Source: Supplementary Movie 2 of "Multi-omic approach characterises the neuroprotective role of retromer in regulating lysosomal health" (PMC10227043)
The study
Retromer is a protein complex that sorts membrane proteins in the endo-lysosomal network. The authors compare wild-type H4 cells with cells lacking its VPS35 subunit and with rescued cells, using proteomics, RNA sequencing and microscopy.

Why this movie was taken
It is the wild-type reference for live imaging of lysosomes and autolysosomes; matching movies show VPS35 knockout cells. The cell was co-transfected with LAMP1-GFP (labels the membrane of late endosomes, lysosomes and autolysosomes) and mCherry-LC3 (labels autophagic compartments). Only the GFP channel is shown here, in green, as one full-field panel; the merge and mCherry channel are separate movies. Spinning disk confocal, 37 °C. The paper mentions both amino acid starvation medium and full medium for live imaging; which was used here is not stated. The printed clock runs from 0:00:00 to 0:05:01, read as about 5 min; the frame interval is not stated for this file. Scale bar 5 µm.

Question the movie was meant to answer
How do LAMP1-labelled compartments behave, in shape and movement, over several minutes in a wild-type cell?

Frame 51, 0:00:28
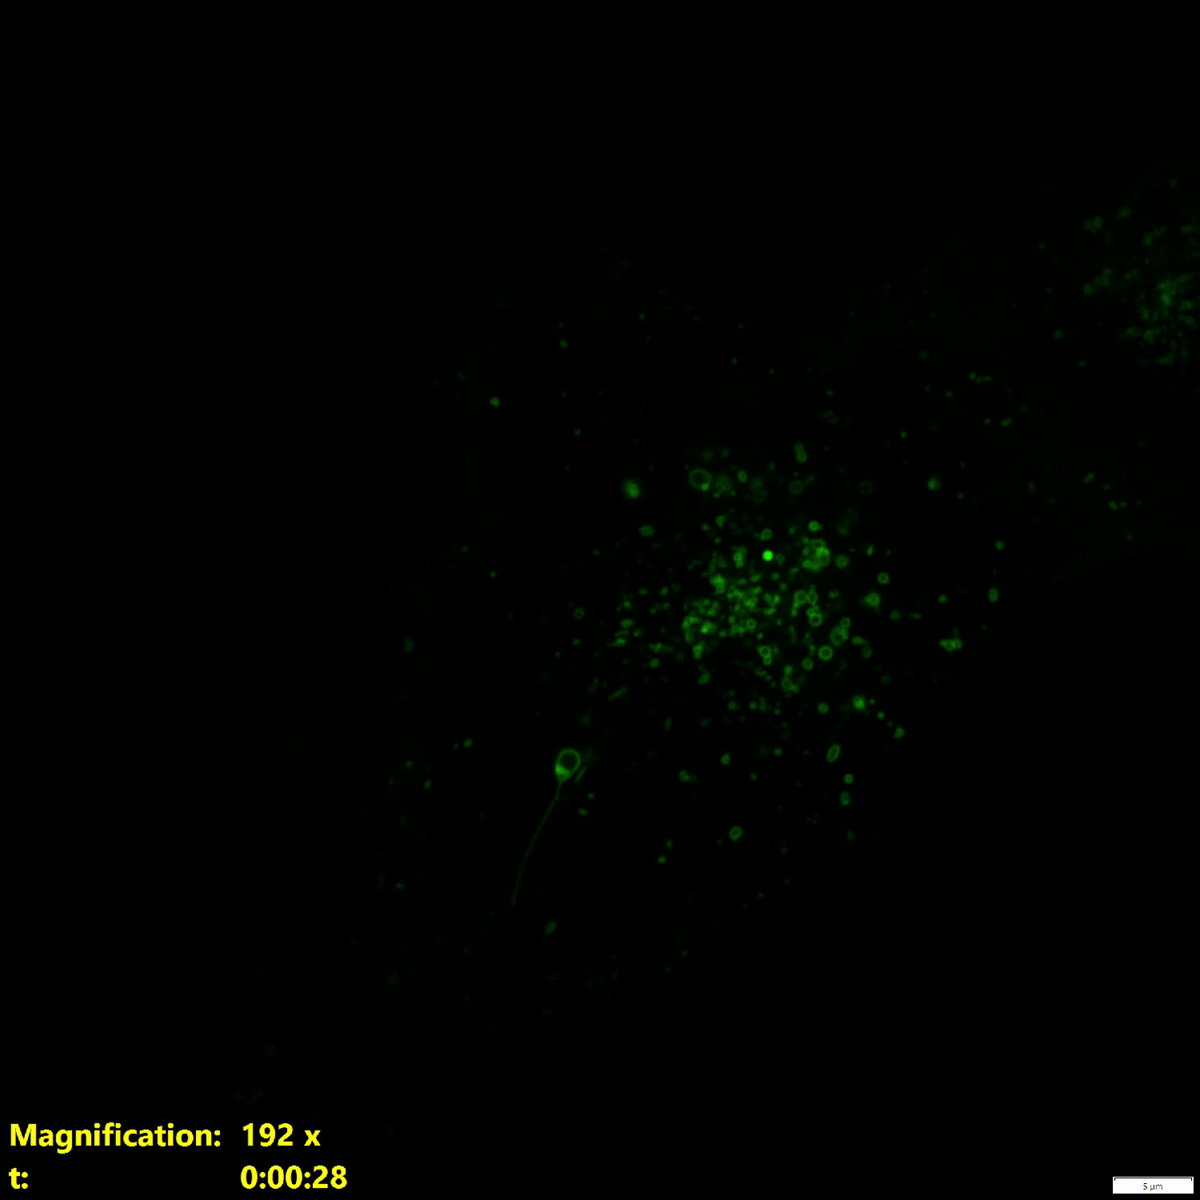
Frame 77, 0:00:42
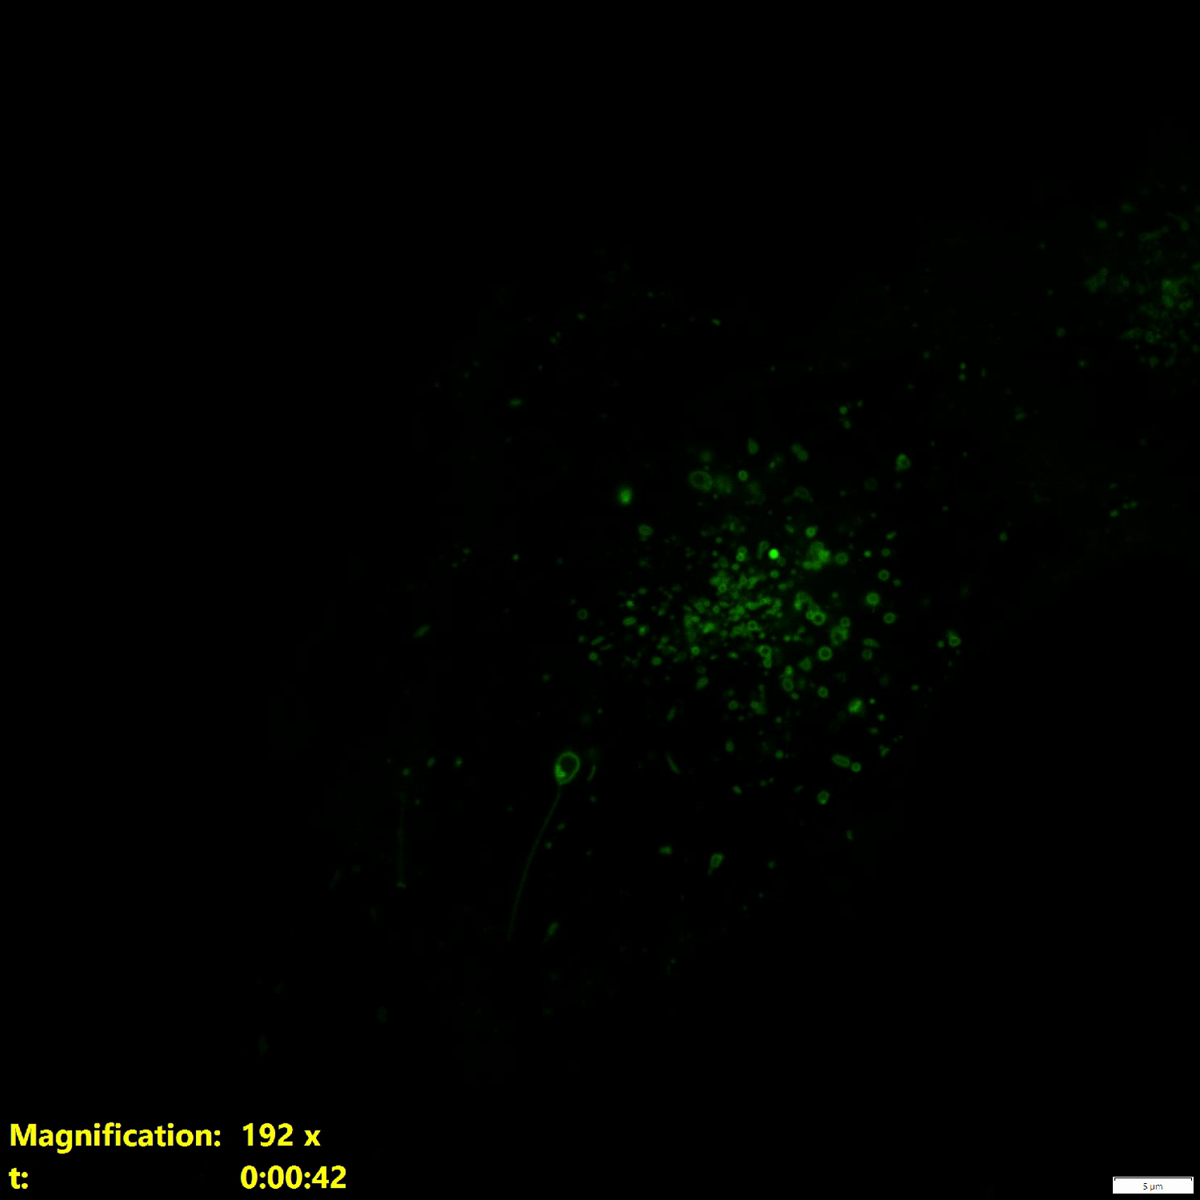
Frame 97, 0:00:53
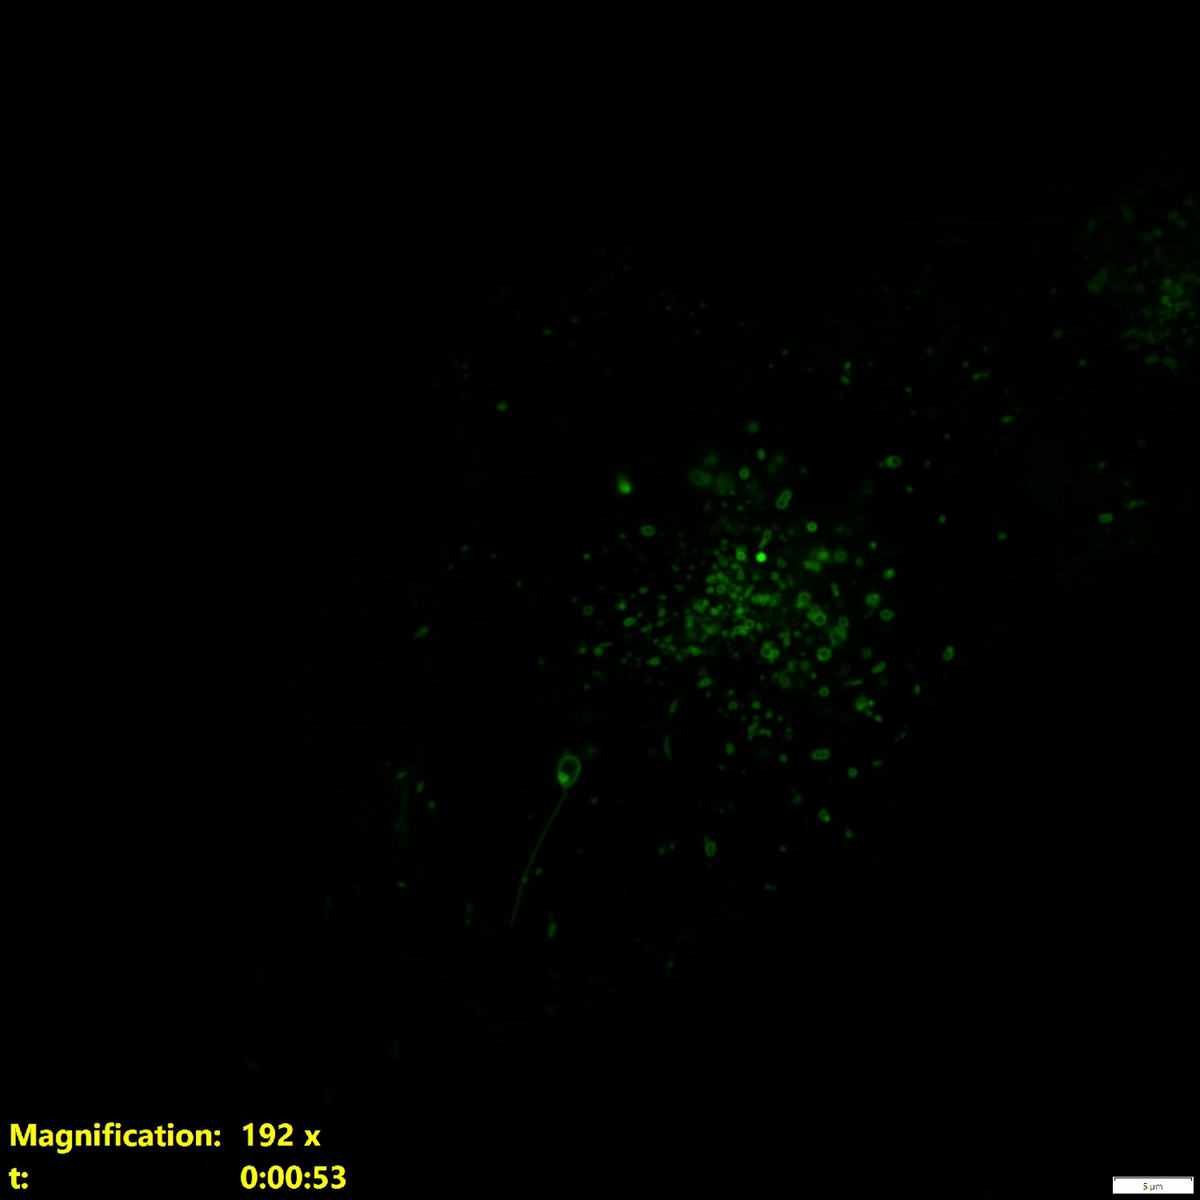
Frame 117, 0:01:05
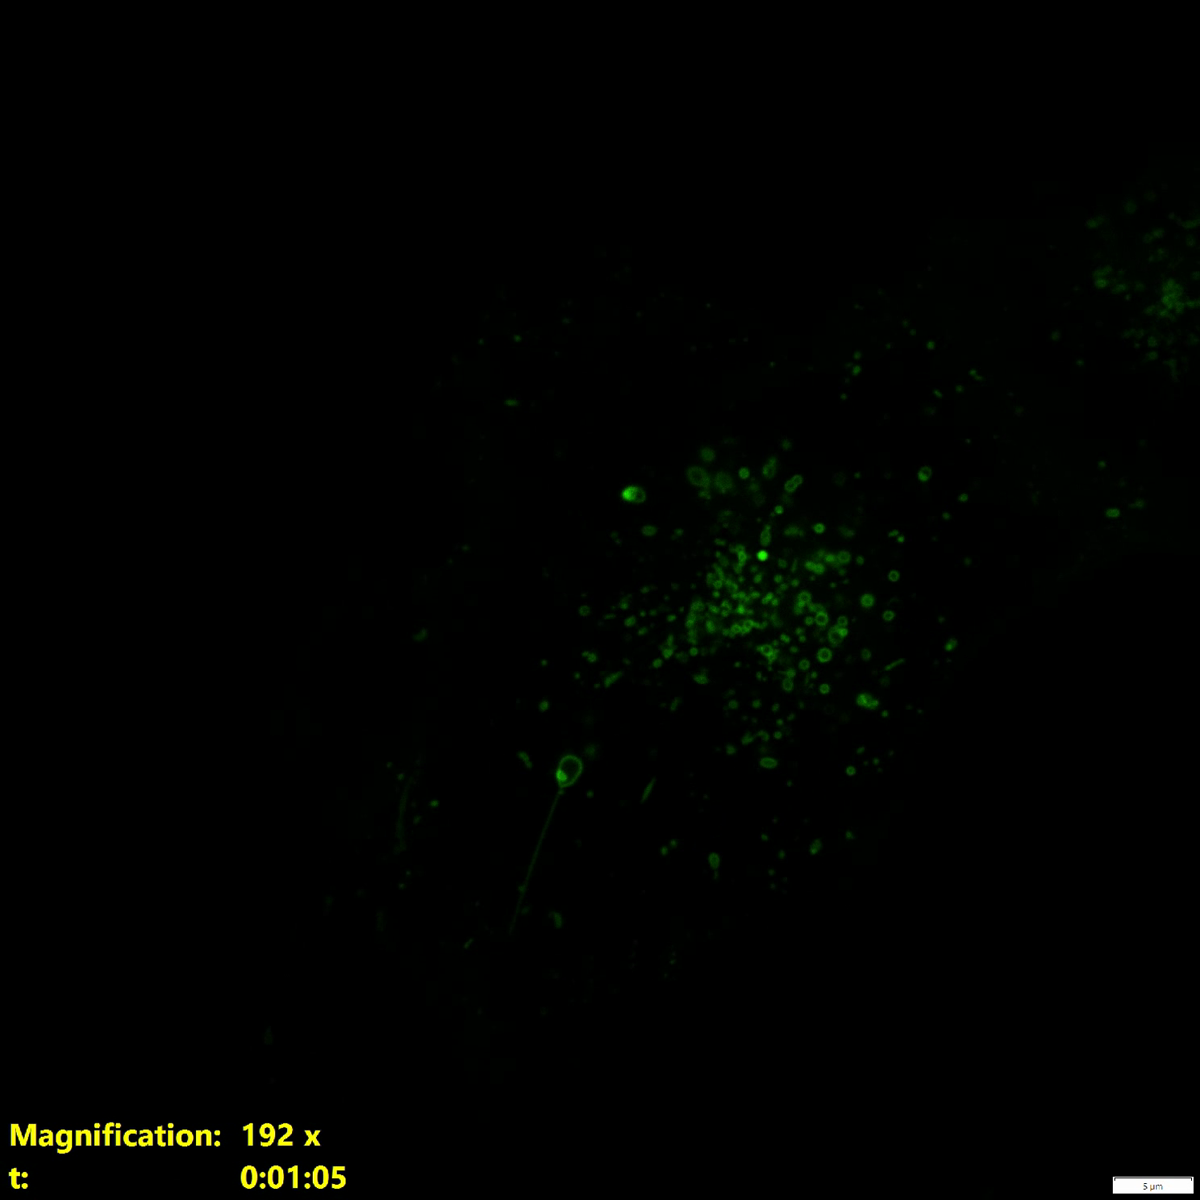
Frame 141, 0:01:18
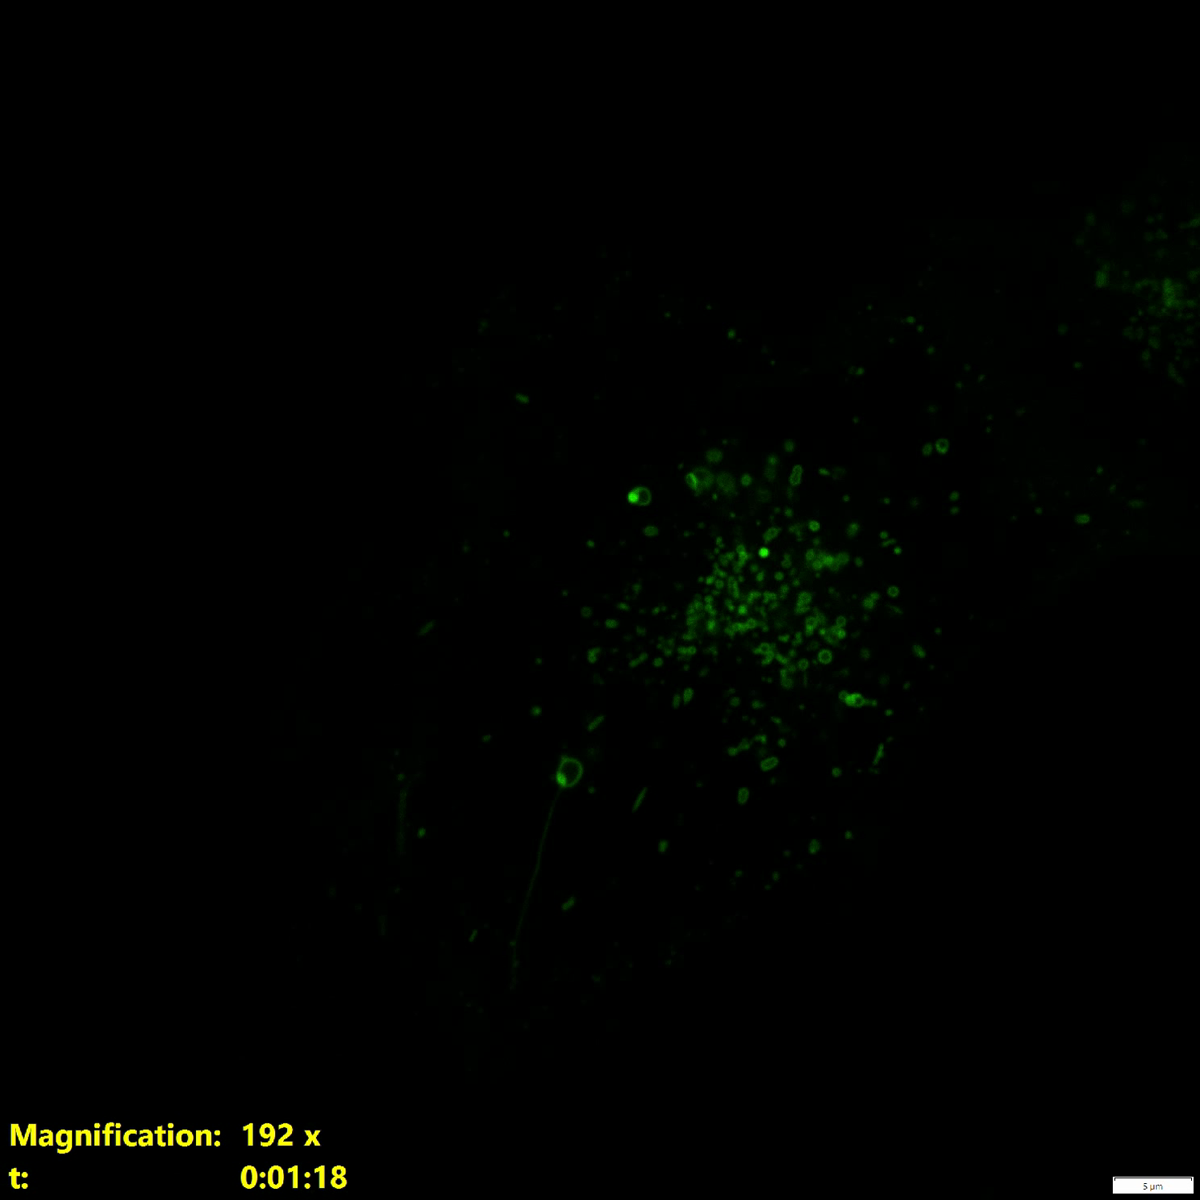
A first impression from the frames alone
Slow extension and much faster recoil repeat on one tubule without a resolved scission. The tubule lengthens at about 0.2-0.4 µm/s. It then loses length at well over 1 µm/s near 1:26-1:28, 1:54, 2:07-2:08 and 3:19, usually keeping a remnant that can grow again. The standard reformation picture goes from tubule to scission to new lysosomes. Here one autolysosome spends several minutes pulling and losing tubules with no demonstrated product. This could be an unproductive search, a way of mixing or recycling membrane, or a wait for scission machinery. Motor pulling followed by tip detachment is inference; microtubules and motors are unlabelled. Microtubule shrinkage could also drive a fast retraction.

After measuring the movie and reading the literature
Autolysosome tubule grows slowly, then springs back
In one cell, a long membrane tube on one digestive compartment crept outward at about a quarter of a micrometre per second and four times shortened more than ten times faster, and in at least two of these the lost length appears to have gone back into the parent instead of being cut off.

Limits first: this is one tubule on one autolysosome in one wild-type cell, filmed in one plane. No second wild-type cell exists in the files, and the one knockout cell has no comparable tubule to test. Microtubules and motors are not labelled, so cause is inference.

Within those limits the observation holds. The tubule lengthens at 0.14-0.29 µm/s in five main phases and loses length abruptly four times, near 1:26, 1:53-1:54, 2:07-2:10 and 3:18-3:19, with peaks of 3.1-3.7 µm/s. The second is over within one frame interval, so its speed is a lower bound. A kymograph made without the tracer shows the same four edges. Slow shortening also occurs near 3:00-3:11. A further apparent drop near frame 130 is a tracing failure: the far end is dim and vesicles lie near it, and the tubule is still there.

Are the losses hidden cuts? A cut should leave the stalk unchanged and remove membrane; retraction should return it. In events three and four the stalk brightens 1.6-1.7 times in LAMP1 and several-fold in mCherry-LC3, the vacated path goes dark, and the autolysosome gains 1.4 and 1.2 times the signal the tubule lost. Such gains are rare elsewhere in the movie (0 of 387 and 3.7% of 407 windows). Gains above 1 mean that neighbouring vesicles or display clipping contribute. The first two events are weaker: the stalk brightens by only about 20%, the first shows a gain three times too large to be tubule signal alone, and the second shows none. Retraction is therefore well supported in 2 of 4 events and likely in the other two.

The tubule bends as if slack in the first and third events, and the third decays with a time constant near 1.1 s. This favours elastic recoil after tip release over steady dragging by a shrinking microtubule, and less strongly over dynein. A vesicle touches the tip just before the second event and an object crosses the kink in the first; whether contact matters is untested.

'Unproductive' is too wide. Fig. 7d appears to show this same autolysosome releasing carriers from other tubules, although one may be a visiting vesicle. The passages read do not report retraction in wild type, and Supplementary Fig. 10 is fixed cells.

The nearest paper opened, PMC4585463, already describes a lysosomal tubule springing back under VPS34 inhibition, and reconstituted tubes retract and re-extend (PMC7090928). What remains new is repetition in an untreated cell, with rates and signal tests: a new case of a known kind.

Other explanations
1) Scission: about 5% for E3/E4, 20-25% for E1/E2. Against: stalk brightens, no fragment on the path. For: vesicles near the old tip in E1 and E2, although their tracks predate the recoils. 2) Tip leaves focus: 5-10%; does not explain the brighter stalk or slack, but the single plane cannot exclude it. 3) Shrinking microtubule dragging the tip: about 7%; usual shortening is tenths of µm/s and steady (established knowledge, not measured here). It could still trigger the release. 4) Dynein pulling the tip back: about 10%; dynein/dynactin-linked retraction is reported for LRRK2 lysosomal tubules. A decaying speed with slack fits this less well. 5) A passing organelle knocks the tip off: a vesicle reaches the tip at frame 204 before E2 and an object crosses the kink in E1; no clear one in E3/E4. Two of four may be coincidence; no statistical test was run.

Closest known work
Nearest: PMC4585463 (opened, passages): under a VPS34 inhibitor a LAMP1 tubule persists and 'springs' back after about 300 s, read as failed scission. Same: lysosomal tubule springing back uncut. Left as new: untreated wild-type cell, four times on one tubule, with rates and signal-return tests. PMC7090928 (opened, passages): reconstituted tubes retract on microtubule shrinkage or tip detachment and, with kinesin-1, retract and extend again; same cycle in vitro. PMC12459091 (opened, passages): tubules on damaged lysosomes retract through RILPL1-dynein/dynactin; different trigger. PMC4823757 (opened, term search): autolysosome nanotubes and vesicle size; only AFM pulling matched. PMC6697732, PMC10203878 (opened, passages): WHAMM and StARD9 in tubulation; no recoil found. PMC5632962 (opened, no match). The searches cover only open papers, and mostly passages.

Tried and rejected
Tracing runs centred on the wrong position (a check crashed) were discarded and redone. Straight-ridge search: finds the known WT tubule (8-14 µm, frames 10-210); KO hits were at most 5.4 µm and those inspected were vesicle chains or short rods. The KO close-up, sampled at 16 frames, shows only short tubular shapes, so the KO is no control for recoil. NE tubule tip trace contaminated by a vesicle; collapse at 298-302 seen, no rate quoted. Apparent drop near frame 130 rejected as a tracing failure. Signal return as proof in all four events: rejected for E2, weak for E1.

